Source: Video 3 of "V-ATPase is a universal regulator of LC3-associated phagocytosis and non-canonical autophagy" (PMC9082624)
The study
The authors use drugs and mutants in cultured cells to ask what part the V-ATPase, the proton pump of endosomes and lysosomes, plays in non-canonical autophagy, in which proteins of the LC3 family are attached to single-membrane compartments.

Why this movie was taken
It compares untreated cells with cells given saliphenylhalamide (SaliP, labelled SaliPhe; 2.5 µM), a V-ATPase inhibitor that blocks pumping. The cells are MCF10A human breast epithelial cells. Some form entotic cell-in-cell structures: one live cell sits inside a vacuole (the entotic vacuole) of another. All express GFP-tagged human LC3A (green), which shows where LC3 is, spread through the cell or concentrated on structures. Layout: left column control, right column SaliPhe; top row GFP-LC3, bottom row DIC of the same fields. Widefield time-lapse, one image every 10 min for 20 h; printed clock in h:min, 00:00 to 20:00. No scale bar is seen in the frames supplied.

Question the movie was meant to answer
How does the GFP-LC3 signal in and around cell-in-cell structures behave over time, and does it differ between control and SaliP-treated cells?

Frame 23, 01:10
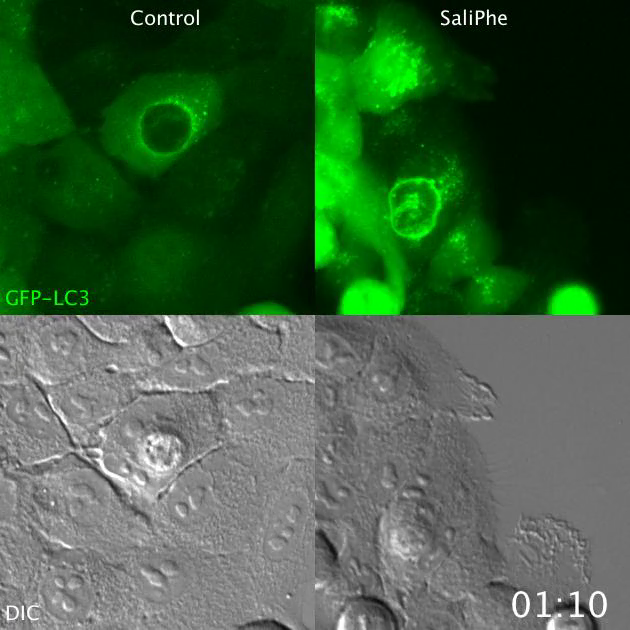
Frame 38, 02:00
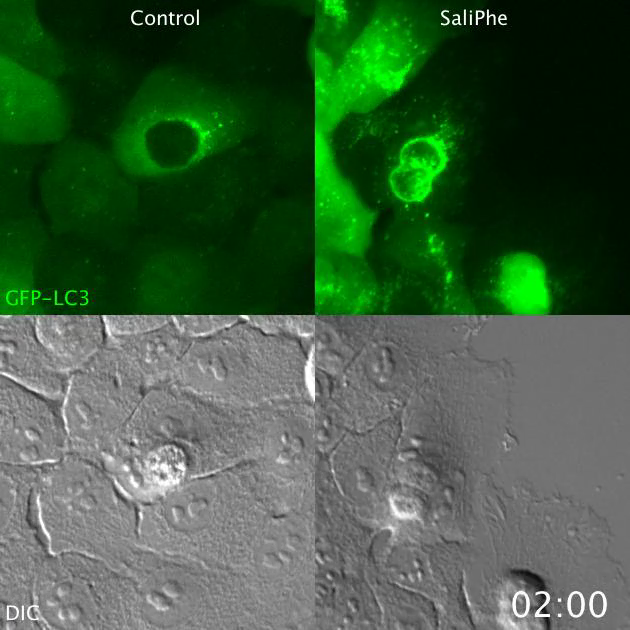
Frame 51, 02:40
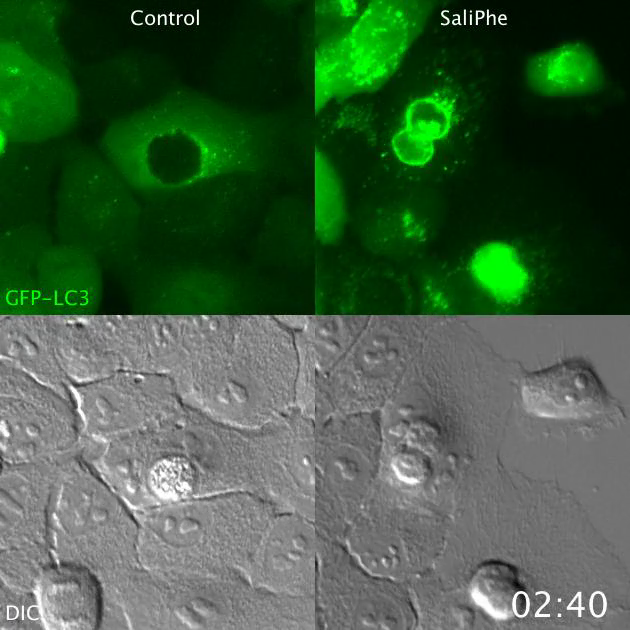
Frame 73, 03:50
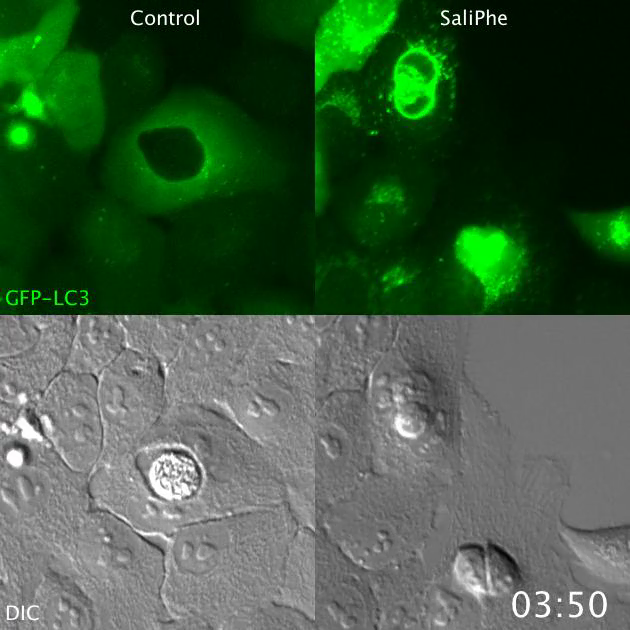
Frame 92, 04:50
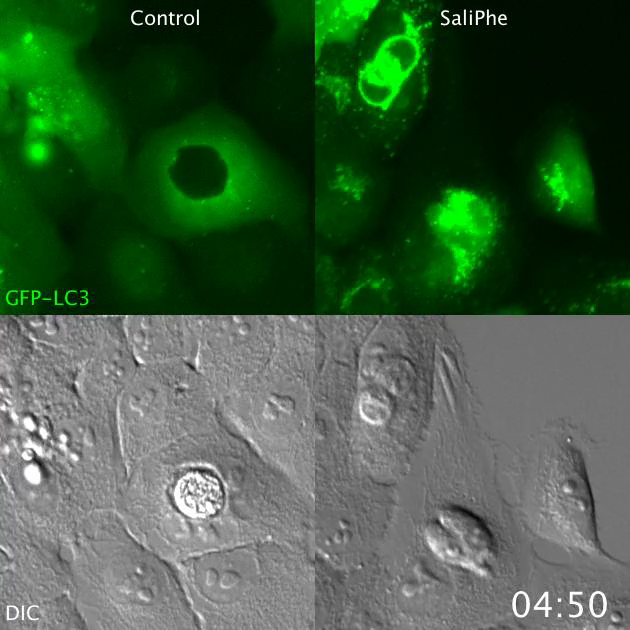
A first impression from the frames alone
Vacuole pinches into a lasting figure-eight and later shows two separate dense cores. The coated vacuole is round until about 01:00, indents by 01:10, is clearly two-lobed by 01:40 and stays so to 20:00, through host division. From about 15:10 each lobe holds its own refractile core with dark space around it. DIC at 00:00 already suggests an uneven, perhaps bilobed inner cell. The inner cell may have split (division, or apoptotic fragmentation) inside one tight membrane, or vacuole fission may have stalled. The control never does this. If inner-cell splitting, it would mean the shape comes from the prey rather than from pump inhibition.

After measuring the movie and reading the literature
Drug-treated cell's prey vacuole becomes a lasting figure-eight
In the one cell shown with a proton-pump blocker, the compartment holding a swallowed cell pinched into two lobes within about an hour and kept that shape for the rest of the 20-hour movie, but whether the remains inside are one dumbbell or two touching pieces cannot be told.

What cannot be tested comes first. There is one SaliP vacuole and one control, and no label for DNA, caspase, inner membrane or lumen. The movie can show a shape, not its cause, and cannot tie it to the drug.

A cell swallowed by its neighbour sits in a vacuole that the host coats briefly with LC3, acidifies and digests. The first reader saw the SaliP vacuole pinch into a figure-eight and later hold two separate dense cores. The first half is right. The LC3 outline is one circle from 00:30 to 01:00; from 01:10 it is indented and two circles follow it better. Two lobes are seen to 20:00, apart from about 05:00-05:40, when the rounded host saturates the image. The host divides four hours after the pinch, so its furrow did not make the waist. The control stays single, with solidity 0.96-0.98 in ten usable masks, and shrinks.

The second half is uncertain. Two-lobed contents appear by 14:10-14:30. At moderate DIC thresholds they form one dumbbell at 8 of 8 late times, but at high thresholds they fall into two near-equal parts at 2 of 8. A bright halo and a 0.45 NA lens could join touching bodies. "Two separate cores" is therefore unproved, and so is one connected core. Estimates of volume and membrane area also scatter too much to support deflation or swelling.

The best guess, at 45%, is that this vacuole takes its shape from a constricted or partly fragmented corpse. The inner cell was peanut-shaped at 00:00, before LC3 arrived, though it was round for the next hour. Published work gives a plausible route: blocking the V-ATPase with another inhibitor switches most inner-cell deaths to apoptosis in MCF10A, with LC3 recruited in every apoptotic case (PMC7822940). Stalled vacuole fission, complete splitting of the inner cell and deflation all remain possible. The first reader's contrast between prey and pump inhibition is not a clean choice, since inhibition could act through the way the prey dies, or simply prevent digestion of an odd-shaped corpse.

The source paper already prints this vacuole. Fig. 5i shows the peanut-shaped cell at 00:00 and two lobes at 01:20 and 04:40. The text, legends and review passages found discuss only how often and how long LC3 stays. What remains as new is that one vacuole keeps two lobes, with two-lobed contents, to 20:00. Counting such vacuoles with and without SaliP, with chromatin and caspase labels, would decide whether this matters.

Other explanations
1. Stalled vacuole fission or host constriction moulding a passive corpse, about 23%. For: a persistent waist, bright LC3 material massed there. Against: no tube or completed split over the 19 h; no host furrow, the host being spread at 01:10. Needs lumen dye bleaching; not possible here.
2. Inner cell fully split into two bodies (division or fragmentation), about 17%. For: near-equal lobes, an arc crossing the vacuole at 01:10, core splitting into near-equal parts at high threshold at 2 of 8 times. Against division: no metaphase plate seen in DIC at 00:10-00:30; LC3 coat and loss of DIC relief at 00:30-01:10 look like death. Needs chromatin label.
3. Partial deflation at unchanged membrane area, about 10%. For: 01:30-03:00 volumes are below the starting ones. Against: size estimates scatter too much afterwards and the waist stays when fitted volume is higher.
4. Two overlapping vacuoles or projection, about 5%. Against: one circle fits at 00:30-01:00 and the lobes move together until 20:00. Repeated frames cannot make the shape; saturation hides it only at about 05:00-05:40.

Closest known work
Nearest opened: PMC7822940 (passages). Same: MCF10A, pump inhibition, LC3 on the vacuole of a dying prey; ConA, CQ or NH4Cl reduce inner-cell death and switch most of what remains to apoptosis. Differs: ConA not SaliP, LC3 there follows apoptosis, no lasting two-lobed vacuole in the passages read. It also cites Krajcovic 2013 and Krishna 2016 for clearance by vacuole fission (not opened). PMC5505699 (opened at passages): mitotic cells or daughters enter hosts; 16HBE with Cdc42 depletion, division at entry. PMC9082624 (source, opened) prints the two lobes to 04:40. Left as new: only that one such vacuole stays two-lobed to 20:00 with two-lobed contents.

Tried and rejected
Threshold-and-fill of the GFP ring caught inner clumps, and the first circle fit had too small a radius bound: discarded. In a check the two-circle fit missed a lobe at 04:00, 07:00, 07:20, 10:30 and 11:00 and is imprecise at 11:20-11:40; sizes from these are not used. Early control masks leaked or were off-centre; redone with correct centres. My first claims of one connected core and of constant membrane area were narrowed after a threshold sweep and on rereading the scatter in a check. Late septum test inconclusive in widefield. Nine searches returned no title or abstract on a lasting two-lobed entotic vacuole; Florey 2011, Krajcovic 2013 and Krishna 2016 were not among the results and were not read.

